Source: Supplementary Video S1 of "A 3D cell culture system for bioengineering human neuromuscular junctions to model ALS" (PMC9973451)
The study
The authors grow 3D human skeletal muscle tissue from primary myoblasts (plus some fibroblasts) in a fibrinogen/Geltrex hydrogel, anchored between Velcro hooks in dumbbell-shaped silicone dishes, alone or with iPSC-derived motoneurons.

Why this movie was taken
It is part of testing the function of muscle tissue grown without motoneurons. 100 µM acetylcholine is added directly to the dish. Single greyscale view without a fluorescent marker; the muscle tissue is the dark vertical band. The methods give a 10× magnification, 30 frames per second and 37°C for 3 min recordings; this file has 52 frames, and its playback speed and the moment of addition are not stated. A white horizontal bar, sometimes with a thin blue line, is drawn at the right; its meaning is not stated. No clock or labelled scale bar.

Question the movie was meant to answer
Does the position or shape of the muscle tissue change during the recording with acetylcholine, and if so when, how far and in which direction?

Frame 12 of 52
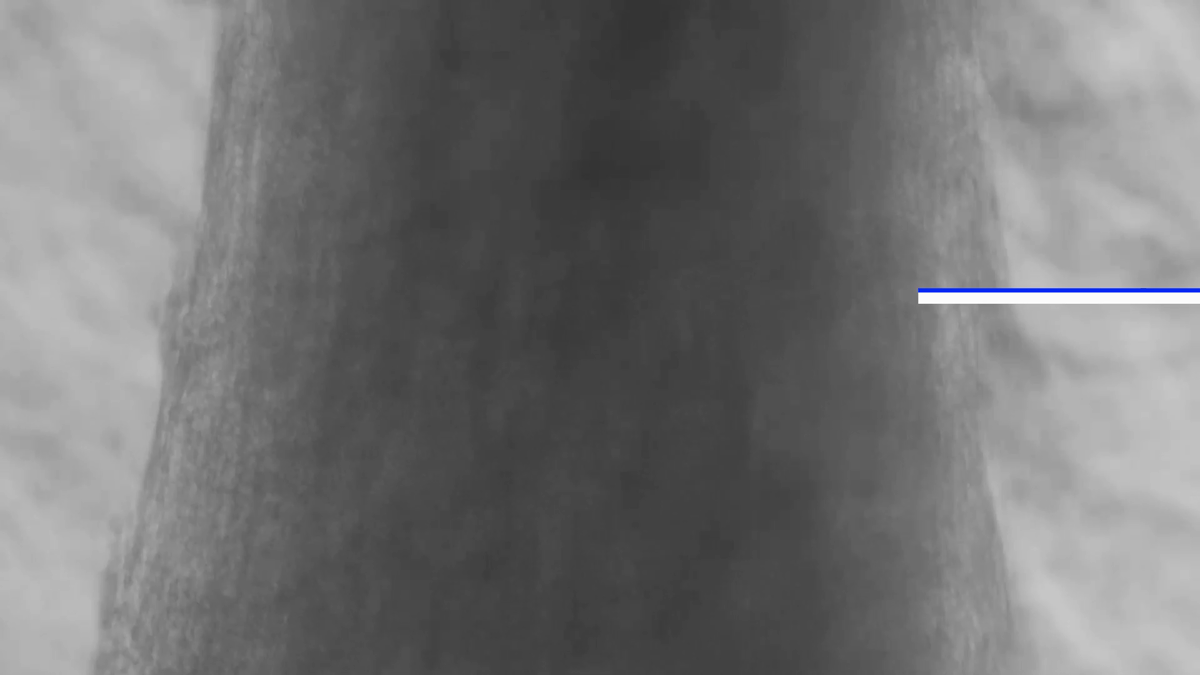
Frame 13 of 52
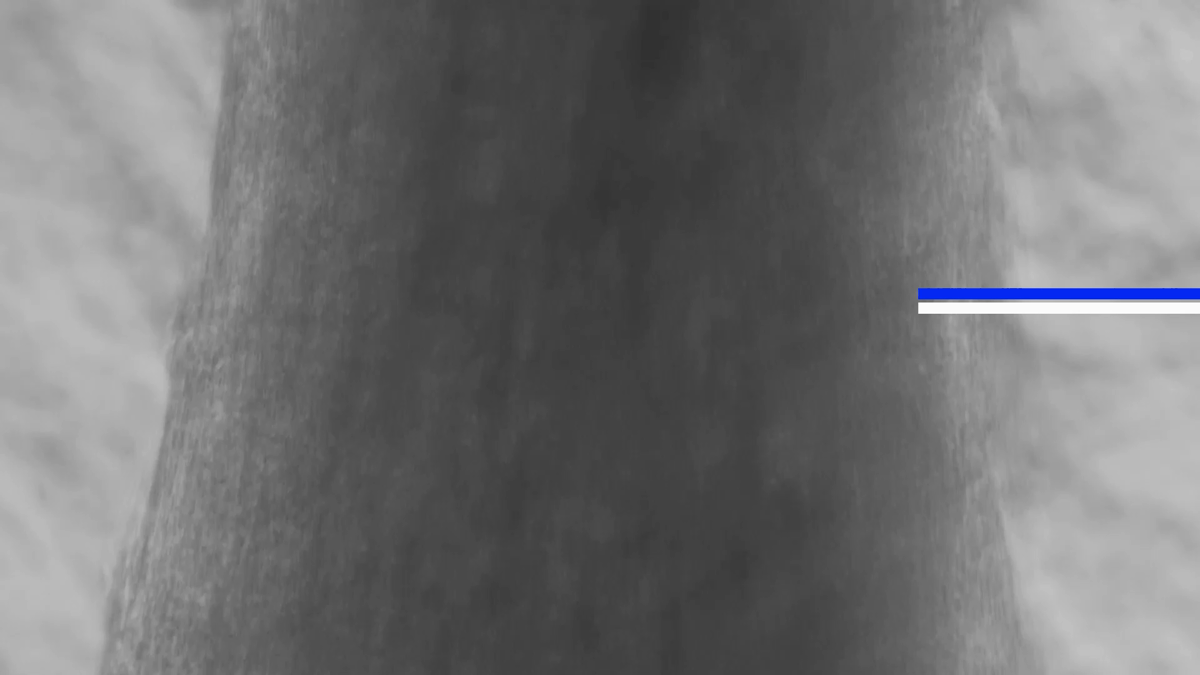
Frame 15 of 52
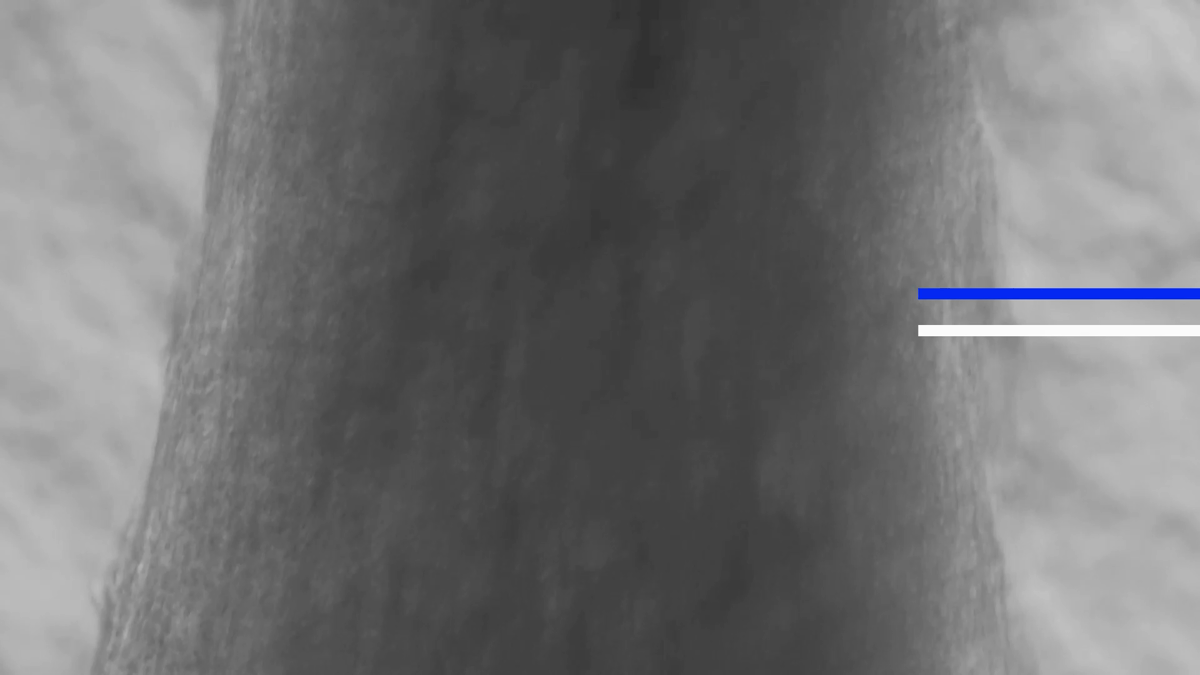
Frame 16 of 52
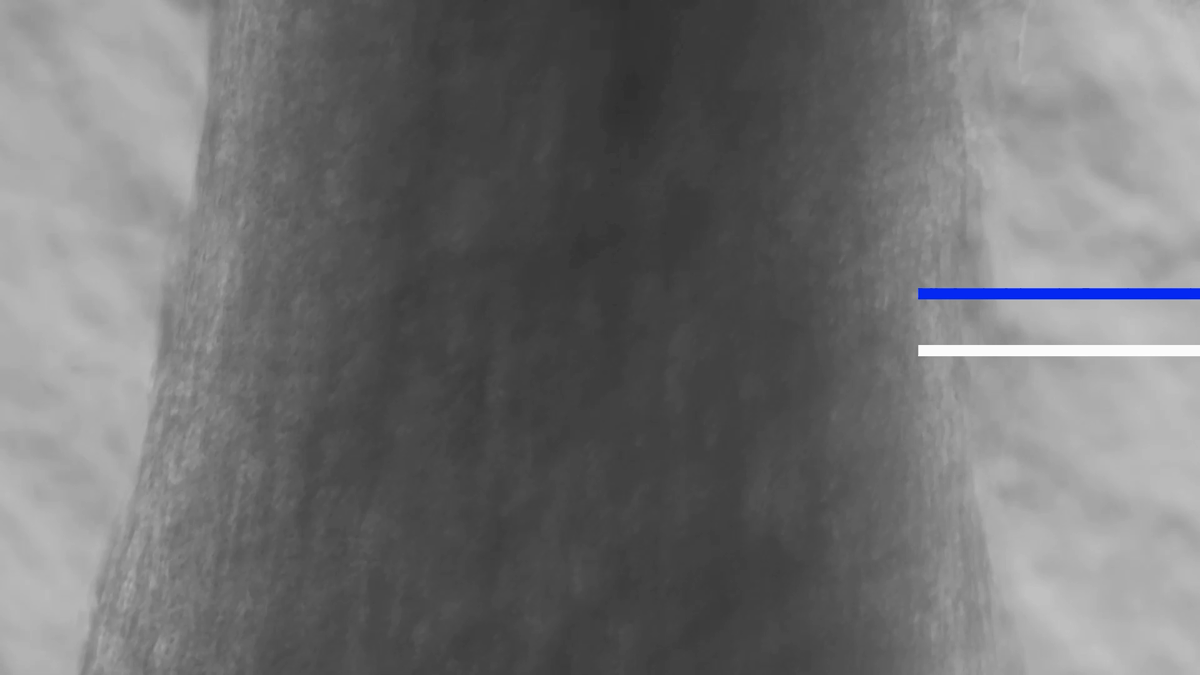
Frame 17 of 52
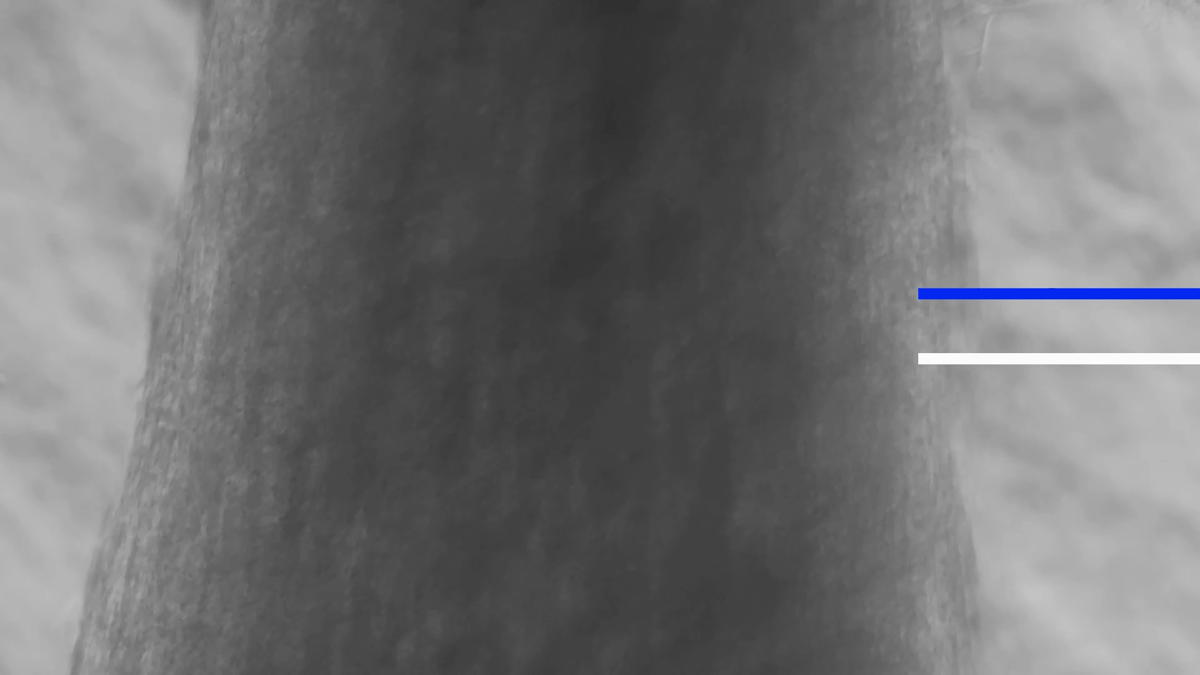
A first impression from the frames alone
The local contraction fades while the segment is still being pulled toward the wide end. By the notes' measurements, this segment is about 4% shorter along its axis from frame 12 to 16. It is already lengthening at frames 17-18 and is near its original length by frame 25. The segment as a whole keeps sliding until about frame 21 and only then turns back. One synchronous contraction followed by relaxation should make strain and position rise and fall nearly together. The lag suggests that myotubes beyond the wide end pull later or longer than those in view, for example because acetylcholine reaches them later or their receptors desensitise more slowly. Alternatively, a viscous gel delays the recoil. A relaxing segment could also be stretched by still-active neighbours, so its lengthening need not mean that its own activity has ended.

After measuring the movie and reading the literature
Muscle strip relaxes locally while still sliding
In one lab-grown human muscle strip given acetylcholine, the visible stretch was already lengthening again while it was still sliding toward its wide side, so the position of one spot does not show when that spot is contracting.

A strip of lab-grown human muscle, held at both ends, was given acetylcholine and filmed through a window covering part of its length. The first reader said the visible part stops contracting before the strip stops sliding. In the one movie that can be tested (1 of 1) this is correct. Why it happens is not tested: anchors, force, calcium and a blocked tissue were not filmed with this strip.

Texture was followed from frame to frame and against several fixed frames. The visible part shortens by about 4-5% and widens, then lengthens clearly from frame 17. Between frames 17 and 21 it loses 44-59% of its shortening while still moving 15-18 px toward the wide side. Three tracking settings agree, with rotation removed and almost constant projected area. Position peaks at frames 21-22. By frame 25 length is within about 1% of the start, yet the tissue remains about 97 px displaced. The background is nearly still in these frames, and known synthetic deformations are recovered under blur.

Some results limit the claim. Frames 9-13 are blurred and optically disturbed, so the peak and the start of lengthening are uncertain, and poor fits gave larger strains. The strip also swings sideways. From frame 15 on, strain follows the speed of sliding (r=-0.92) better than position (-0.36). A single contraction working against a slow load could give that too.

In a strip held at both ends, a spot moves with the length balance of all tissue on either side, so local length and position need not agree. If the anchors held, tissue outside the view stayed shortened or stretched after the visible part recovered. Unequal timing is the best explanation, passive delay a serious rival, and they may act together. Late acetylcholine arrival and desensitisation are only ideas.

The drawn bar returns almost to its start, but the texture ends 44-50 px away, so the bar understates the excursion and the incomplete return.

The other movie has no measurable axial shortening, so there is no replicate. All four figures were opened. The paper plots displacement, its block by BTX, and calcium, but no local strain. The nearest opened work, PMC13492994, already defines the time difference between peak strain and peak displacement in engineered heart tissue. What is left is a single skeletal-muscle example, useful as a caution that one-point displacement is not local contraction.

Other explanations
1) Passive viscous or viscoelastic delay of one contraction (about 30%). For: strain follows velocity (r=-0.92) better than position (-0.36) from frame 15; slow smooth return at frames 27-52 with almost no local strain change. Against: both series decline together, so the correlation is weak evidence; something outside the view must still have shortened, or stretched, during frames 17-21. May act together with unequal timing.

2) Fluid push or sideways swing from adding the drug (about 7% for the lag; likely contributes at frames 9-13). For: blur, background shifts, x swing. Against: background steady in the secure frames; BTX plus ACh flat (Fig 1H; n=2 in Fig 1I).

3) Tilt, rolling or focus change imitating strain (about 5%). For: focus and sideways motion. Against: shortening with widening at constant projected area, only mild top-bottom sharpness gradient, no false strain from blur. Rolling of a flattened band not fully excluded.

4) Slipping or bending anchor (about 3% alone): not testable; could explain the 44-50 px left at the end.

5) Local fibres still active but stretched by stronger neighbours: a form of unequal contraction, not excluded.

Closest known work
Nearest: PMC13492994 (opened at passages), engineered heart microbundles; defines 'Strain Peak Average Asynchrony', the frame difference between peak displacement and local peak strain. Same quantity; differs in beating heart tissue. Left as new: one example in human skeletal tissue after a single drug addition.
PMC7351515 (opened at passages): finite-element model; a held muscle has shortened and lengthened parts through its connections. Same non-local principle, no timing.
PMC6516829 (opened at passages): parent 3D human muscle system; ACh calcium responses and contraction; no strain against position in the passages read.
PMC10716988 (opening only): early shortening then rebound stretch in single-ventricle hearts. Same pattern, other organ.
PMC7235410, PMC5725405, PMC6189036 (openings only): non-uniform sarcomere lengths in whole muscle.
PMC10965069 (opening only): subdomain deformation tracking in heart microbundles.

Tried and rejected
Edge-based width alone: threshold jumps. Matching frames 12-15 to frame 52 or frame 8 to 17: correlation 0.32-0.37, inflated strains, not relied on. A first full-resolution registration returned no output. Video2 as replicate: no measurable axial strain. The bar as position record: disagrees with texture. The claim that about 70% of travel follows peak shortening: true only for the chained measure, so not kept. Seconds: not stated, so the lag is given in frames.

